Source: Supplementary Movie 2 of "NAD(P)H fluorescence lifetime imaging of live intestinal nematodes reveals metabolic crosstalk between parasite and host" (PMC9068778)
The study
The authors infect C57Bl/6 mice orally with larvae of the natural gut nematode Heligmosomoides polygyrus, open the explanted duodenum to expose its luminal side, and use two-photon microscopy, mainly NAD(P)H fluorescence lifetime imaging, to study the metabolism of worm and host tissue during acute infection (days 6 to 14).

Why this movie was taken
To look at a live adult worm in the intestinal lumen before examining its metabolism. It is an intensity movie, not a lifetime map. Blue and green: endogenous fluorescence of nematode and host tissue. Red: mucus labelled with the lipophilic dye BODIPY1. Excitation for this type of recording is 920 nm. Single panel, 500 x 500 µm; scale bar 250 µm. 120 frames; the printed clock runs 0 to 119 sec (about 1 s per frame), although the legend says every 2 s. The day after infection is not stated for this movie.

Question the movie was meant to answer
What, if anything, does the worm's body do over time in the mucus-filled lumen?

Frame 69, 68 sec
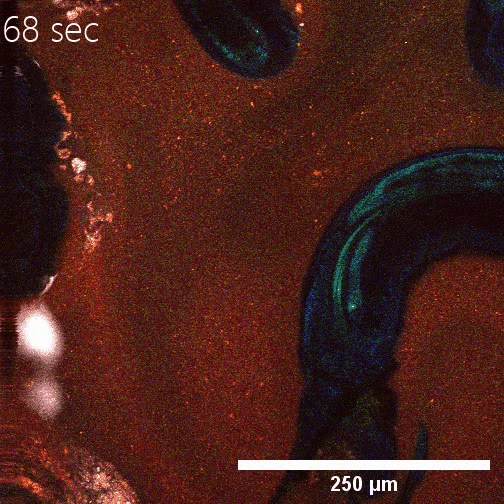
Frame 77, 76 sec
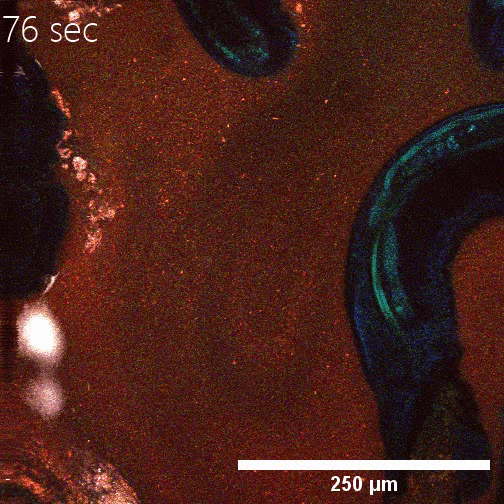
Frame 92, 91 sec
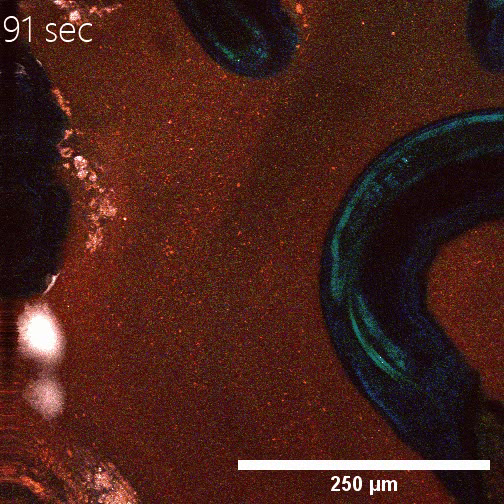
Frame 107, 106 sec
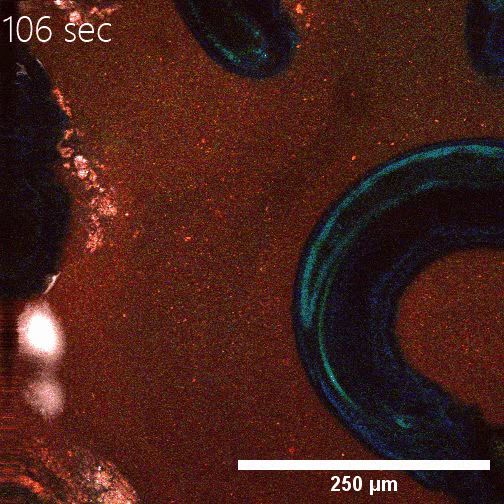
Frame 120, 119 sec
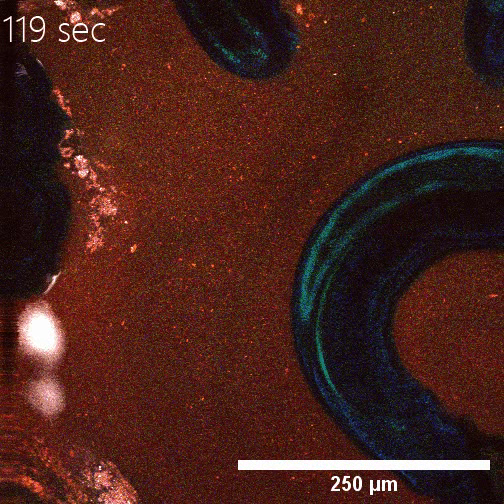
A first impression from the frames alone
Mucus creeps tailward, reverses while the worm slides, then creeps on during the worm's rest. Seen: a small group of BODIPY1 specks that looks like the same group in successive frames moves about 30 µm toward the tail side in 3 s at 71-74 sec. It then creeps at a few µm per second until about 88-91. It moves back by nearly 30 µm at 91-98, while the arch slides and its flank bulges. It then drifts tailward again by about 35 µm (about 2 µm/s) from 98 to 115, mostly while the worm rests. The notes mention only the first slip. Inference: the fast moves and the reversal are flow displaced by the body. The steady drift with a still worm needs another driver: slow elastic recoil of mucus, a body loop out of view, perfusion, or residual host flow. Specks beside the lobes at 23-40 sec hardly move, so a constant drift of the whole preparation is unlikely.

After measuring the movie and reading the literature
Fluid streams past a gut worm holding still
In one recording of a living gut worm, dye-stained fluid beside it surged, reversed once as the worm lurched, and then kept streaming slowly through the gap between worm and gut wall while all visible parts of the worm held nearly still; what pushed it is not known.

The first reader saw stained specks beside the hooked worm move tailward, jump back and creep on. This is real in the one movie where it can be tested. Tracking recovers an added shift and shows fluid moving past still host clumps. Continuous tracks all carry the same reversal. Sizes agree with the first reading: 34 µm tailward at 71-74 s, 27 µm back, then 30 µm tailward at 97-115 s. The reversal is a jerk of about 3 s, frames 94-97, not a seven-second retreat.

The explanation is partly right. Three of four surges fall together with fast movement of the visible worm, and the reversal falls together with a lurch of a second body at top right. One surge, frames 85-86, has little visible motion, and six seconds of flank advance, frames 88-93, give no surge. A correlation with the second body looked strong but rests on the single reversal; without it, it is not significant. Displacement by the worm is therefore secure for the reversal and likely, not shown, for the rest. Movie 1 also shows surges and reversals around a moving worm.

The creep is the more interesting part. Over frames 104-111 visible worm edges move about a pixel or less, while fluid moves at 1.75 µm/s. Its speed across the gap is a parabola, near zero at host clumps and worm flank (R² 0.98), and across 17 s there is no detectable decay. That is how a liquid pushed through a channel behaves. It excludes drift of the preparation and argues against drag by a sliding worm and elastic recoil. In-plane flux falls along the gap, so part of the flow probably leaves the plane.

What pushes it is untested. Methods describe a heated dish without perfusion. An unseen worm part is my first choice, at about 40%. Background flow in the dish stands at about 30%, because the earlier rest, frames 22-42, which lacked tailward flow, still had a drift of 0.2-0.9 µm/s in another direction. No moving shadow was found.

The paper describes worm motion through mucus and prints snapshots at 97 and 98 s, but reports no flow in the text and figures opened. The nearest work studied the same worm's locomotion in vitro or pumped flow in worm-free intestine. Displacement and channel flow are ordinary physics; the measured profile beside a live gut worm is a new case, from one movie and one rest. Beads, z-stacks and worm-free explants would decide the driver.

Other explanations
Different specks entering the plane: <2%, continuous tracks and lag-proportional displacement.
Stage or tissue drift: <2%, fixed clumps and zero flow at both walls.
Drag by the worm sliding along its arc in the late rest: <5%; flow is zero at the flank and the band slides 0-1 px per 4 s. At frames 76-83 the profile peaks near the flank, so body motion may contribute there.
Elastic recoil: about 5%; flow settles within 2-3 s after frames 97 and 101, then does not decay. No rheology was measured.
Background flow in the dish (heating, evaporation, levelling, leak): about 30%, raised because the earlier rest also shows a slow drift of 0.2-0.9 µm/s in another direction. Untested.
Perfusion: <5%, none described.
Host wall movement outside the field: about 15%; in-field host is still.

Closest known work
Nearest: PMC11461085 (passages read), the same worm's locomotion in medium and 2% alginate, laminar flow inferred from Reynolds numbers; in vitro, and the passages read do not track the fluid.
PMC8231847 (passages read): tracer velocimetry in perfused, fixed mouse intestine, slower near the wall as in pipe flow; pumped, no worm.
PMC4067314 (passages read): bead velocimetry around possum villi under pumped flow; no worm.
PMC12397131 (listing only): microfluidic flow over mucus.
Left as new: a measured luminal flow profile between host wall and a live helminth, from one movie. Not found in 10 searches, which match titles and abstracts of open papers only.

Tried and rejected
Constant drift, repeated frames, speck turnover. Sliding-worm drag. Elastic recoil, by decay fit. Moving shadow of an overlying worm: none seen; dye-poor bands look carried by the flow. Visible tail motion as driver: starts about frame 112, creep is present from 103. Second-by-second coupling to the top-right body: rests on one event. Coupling to the flank: R² 0.14 without frames 94-96. Gating by posture: earlier rest has its own slow drift. One script stopped midway and was rerun.

